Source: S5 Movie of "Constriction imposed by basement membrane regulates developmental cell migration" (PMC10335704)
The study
The authors live-image border cells, a small group of follicle cells that leaves the anterior follicular epithelium of the Drosophila egg chamber and moves between the nurse cells to the oocyte. They alter components of the basement membrane surrounding the whole egg chamber and examine the border cells.

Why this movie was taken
It compares the behaviour of the cluster in two genotypes in dissected, cultured egg chambers. Top panel: control (tslGFP; tjGal4). Bottom panel: tslGFP; tj>LanB1RNAi, where RNAi against Laminin B1 is driven in all follicle cells to lower laminin. Greyscale signal is GFP driven by a torso-like enhancer, active in border cells and a group of posterior follicle cells; nurse cells are not labelled. The magenta asterisk marks one border cell followed by manual tracking. The methods give z stacks every 3 to 4 min and tracking over 20 min in the late phase of migration; the exact interval of this 6-frame file is not stated and no clock is printed. Scale bar 10 µm.

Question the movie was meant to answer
Does the marked cell change its position within the cluster over time, and how do the two genotypes compare?

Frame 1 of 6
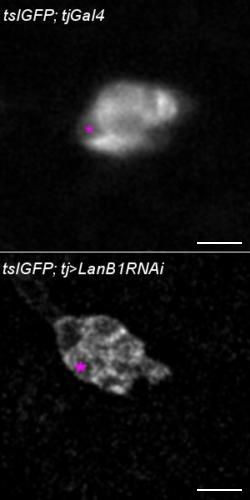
Border cells migrate as a cohesive cluster, typically four to eight motile cells around two non-motile polar cells. In other work, guidance receptors read ligands from the oocyte and activate Rac in the leading cell, E-cadherin grips the nurse cells and holds the cluster together, and actomyosin at the outer edge helps set its shape (PMC7200163). Control clusters switch between running and rotating, and single border cells can also slide over the polar cells and exchange neighbours (PMC5382290). The basement membrane lies outside the epithelium, and there is little or no matrix on the nurse cells the cluster crawls over (PMC8547955), so laminin loss could act indirectly, by altering the stiffness of the chamber and how its nurse cells press on the border cells. Because tj drives RNAi in all follicle cells, laminin made by the border cells themselves may also fall.

Both clusters are already among the unlabelled nurse cells. The control group is compact, about 22–25 µm long, with one rounded, bright lobe at an end. The LanB1 RNAi group is also cohesive, but has a short, blunt protrusion at one end and a thin, faint process at the other. A wider view of this same RNAi chamber shows the oocyte ahead of the blunt protrusion, so that end is the front; the control lobe is probably its front too. Both tracked cells therefore start at the rear periphery. The control is blurrier, so its smoother outline is not evidence of a difference between genotypes.

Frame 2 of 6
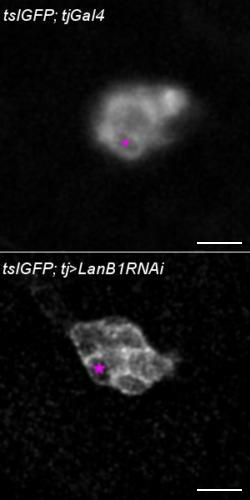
The control border cells are changing places while the cluster advances. The tracked cell moves about 8 µm, from the rear edge to the flank, while the cluster's rear and front shift only about 2–3 µm, so most of its movement is relative to its neighbours. It swings about 45° around the cluster's centre, whereas the bright lobe and the rest of the signal turn only about 5–10° the same way. A rigid tumble in this plane would turn them equally, so the cell seems mainly to slip past its neighbours; a roll out of the plane remains possible, since the borders are blurred.

The LanB1 RNAi cluster also advances, but its tracked cell moves only about 4 µm, close to the 3–4 µm shift of the rear edge, and so keeps its rear position. The front tip gains less, and its narrow protrusion is now a broad wedge, as if a cell body has moved in behind it; a change of focal plane could contribute. Pulling at the front with retraction at the rear, probably by Rac and myosin respectively, would move the group without reordering it. Both shifts support the front assigned earlier.

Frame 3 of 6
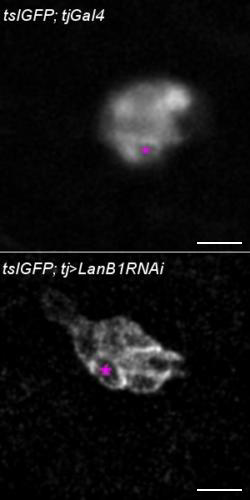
The control border cells keep exchanging places, and the cluster is also turning slightly. The tracked cell advances about 4–5 µm along the flank, while the rear edge gains about 2–3 µm and the front only about 1 µm, so it is overtaking neighbours as the group moves. It swings a further 25° around the centre, and the lobe and the rest of the cluster turn the same way by about 5–10°. A modest rotation of the whole group therefore carries part of the movement and sliding past neighbours supplies the rest, a mixture known from other control clusters (PMC5382290); rotation out of the plane could add to it.

In the LanB1 RNAi cluster, the tracked cell moves only 1–2 µm, about as far as the front tip, and stays behind the same flank neighbour, so cell order is preserved. The front wedge now ends in two short prongs, either two protrusions of one cell or the tips of two cells, probably driven by Rac-dependent actin. At the rear, a faint, rounded extension joins the cluster more clearly. It may be a trailing cell or a slowly retracting tail, but a change of focal plane could also have revealed it.

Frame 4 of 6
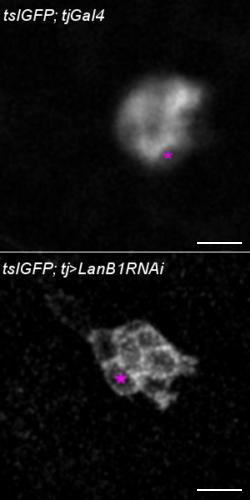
The control border cells are still rearranging, but more slowly relative to the group, and whole-cluster turning now makes up more of the motion. The tracked cell advances about 5 µm while the cluster's rear gains about 3 µm and its front about 2 µm, so only about 2–3 µm is overtaking. It swings about 15° around the centre, and the rest of the cluster turns about 5–8° the same way; its distance from the bright lobe hardly changes, at about 12–13 µm. The cell now lies on the forward part of the flank, with the lobe still ahead. Its position is approximate because the mark sits at the blurred margin.

The LanB1 RNAi cluster also moves forward, by 3–4 µm, and its tracked cell is carried about 4 µm in the same place, between the same rear and flank neighbours. Laminin-depleted cells therefore remain motile without visibly trading places. The flank neighbour ahead has sent out a ruffled protrusion to the side, probably Rac-driven actin, while the front prongs have become short and blunt. The rounded rear extension is now a faint strand, which fits a stretched or retracting tail, though a focal shift could also thin it.

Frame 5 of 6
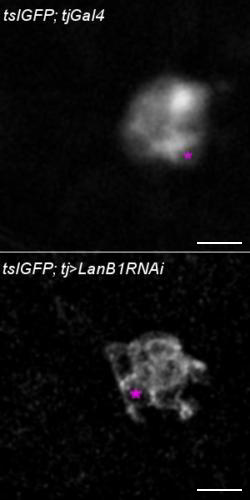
The control border cells have brought the tracked cell from the rear to the front within the movie. It advances about 4 µm while the rear and front edges gain only 1–2 µm, and it now lies about level with the bright lobe, on the opposite flank. In this step the lobe swings about as far around the centre as the tracked cell, roughly 15° each in the same direction, the signal between them turns about 10°, and the two stay about 12 µm apart. Rotation of the whole cluster, rather than further passing of neighbours, can therefore account for most of this advance.

The LanB1 RNAi cluster moves forward and sideways while becoming shorter: the tracked cell and the rear cell each shift about 5 µm, but the front tip only about 2 µm, and the visible area falls by about a quarter. The cells keep their order, so the rear closes up without overtaking; a change of focal plane could add to the smaller area. A wider view of the same chamber shows its posterior end swinging sideways by up to 2 µm in this interval, so part of the sideways shift may be chamber movement. The tracked cell appears to extend a new side process, while its flank neighbour's ruffle is now a stalk with a knobbed tip, so laminin-depleted cells still remodel actin actively. Protrusion alone evidently does not reorder them; stronger confinement or altered adhesion could hold their places. The rear strand has almost vanished, through retraction or loss of focus.

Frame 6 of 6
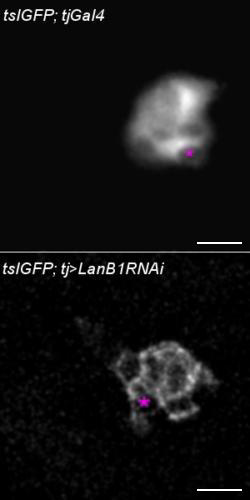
The control border cells hold their new arrangement in this last interval. The tracked cell moves less than 1 µm, about as far as the cluster as a whole, and neither it nor the bright lobe turns around the centre. The cell ends at the front, level with the lobe but on the opposite flank, about 12 µm away. The lobe's forward corner tapers into a short point, probably a protrusion, though this frame's display differs and may sharpen it. Rearrangement is therefore episodic: most of the overtaking came earlier.

The LanB1 RNAi cluster shifts obliquely by about 2–3 µm and carries its tracked cell with it, still between the same rear and flank neighbours. The rear cell becomes shorter and rounder, as expected if its trailing edge contracts, and faint signal is again visible behind it, so the trailing process had probably left focus rather than been retracted. The tracked cell's side process persists but is broader and fainter. The flank neighbour's knobbed stalk is replaced by a compact, flat-edged outline, so this protrusion probably retracted.

Over the movie, the control cell swung about 100° around its cluster, from rear to front, while the whole cluster turned about 30° the same way, so sliding past neighbours and rotation both contributed. The laminin-depleted cell shifted by only about 25° and kept its place in a moving, protrusive group. This suggests that laminin loss limits rearrangement rather than motility, but one cell per genotype cannot show how often, or whether chamber mechanics or altered adhesion is responsible.

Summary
Border cells migrate as a cohesive group: Rac-driven protrusion pulls, E-cadherin grips nurse cells and holds the group together, and actomyosin at the outer edge helps set its shape (known from other work). Cells can change places when the whole cluster rotates or when single cells slide past neighbours (PMC5382290). No clock is printed here, but the RNAi panel is the same cluster as in the study's wider, clocked film (1 h 08 to 1 h 28), so its frames are 4 min apart and span 20 min. The control was probably filmed similarly.

In the control, the cluster advanced about 7–10 µm, while the tracked cell travelled about 22 µm, from the rear (frame 1) along the flank (frames 2–4) to the front (frame 5), then held there (frame 6). The cell swung about 100° around the centre, while the bright lobe and the rest of the cluster turned about 30° the same way. Sliding dominated early (frames 1–3); from frame 4 to 5 cell and lobe turned together, as in whole-cluster rotation.

The LanB1 RNAi cluster advanced about 10–14 µm, with its rear gaining more than its front, and drifted sideways. Its tracked cell moved about 14 µm forward, turned only about 25°, and kept its rear-flank place throughout. A flank protrusion grew in frames 4–5 and had gone by frame 6. Laminin-depleted cells therefore stayed motile and protrusive. How laminin outside the cluster affects cell exchange, through chamber mechanics or adhesion, is not shown.

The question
Yes in the control, no in LanB1 RNAi. The control cell outran its cluster's centre by roughly 13 µm between frames 1 and 5, most strongly from frame 1 to 2, and ended level with the front lobe, on the opposite flank. The RNAi cell kept its place between a rear and a flank neighbour, most clearly in frames 4–6, and moved with the group.

The movie answers clearly for these two cells but only partly for the genotypes: it follows one cell in one cluster each. A second, sharper control in the study also shows a marked cell changing place, from flank to rear in 20 min, which supports the control result. Control borders here are blurred, so cell identity rests on the manual mark, least securely in frames 4–5, and out-of-plane rotation is not excluded. Distances in the RNAi panel follow its scale bar, which disagrees with that of the wider film by about 1.5-fold; angles and cell order do not depend on it. Laminin's mechanism is not tested.

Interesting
1. The RNAi cluster's rim seems to loosen: by frames 5–6 a notch separates the tracked cell from its flank neighbour, beside a rounded core, as the cluster shortens. Border cell adhesion may weaken, or cells may be squeezed between nurse cells. Low to moderate confidence. Test: image E-cadherin and nurse cell membranes, and measure cluster compactness across many clusters.

2. A faint process trails the RNAi cluster. The wider film shows it long before and after this sequence, from about 40 min to 2 h, still attached as the cluster nears the oocyte. Its near-loss in frame 5 was therefore probably focal. It could be a poorly retracted tail, implying altered rear myosin activity, or a stretched trailing cell. Moderate confidence that it is long-lived, low for its nature. Test: full z stacks with membrane and myosin reporters, and the same view of clusters in which only border cells lack LanB1.

3. The control's bright lobe turns by about 30° but stays in the forward half while another cell arrives level with it, so leadership may be shared or retained during rearrangement. Moderate confidence for the lobe persisting, low for it being one cell. Test: mosaic or photoconverted labelling of single cells with a Rac activity sensor.

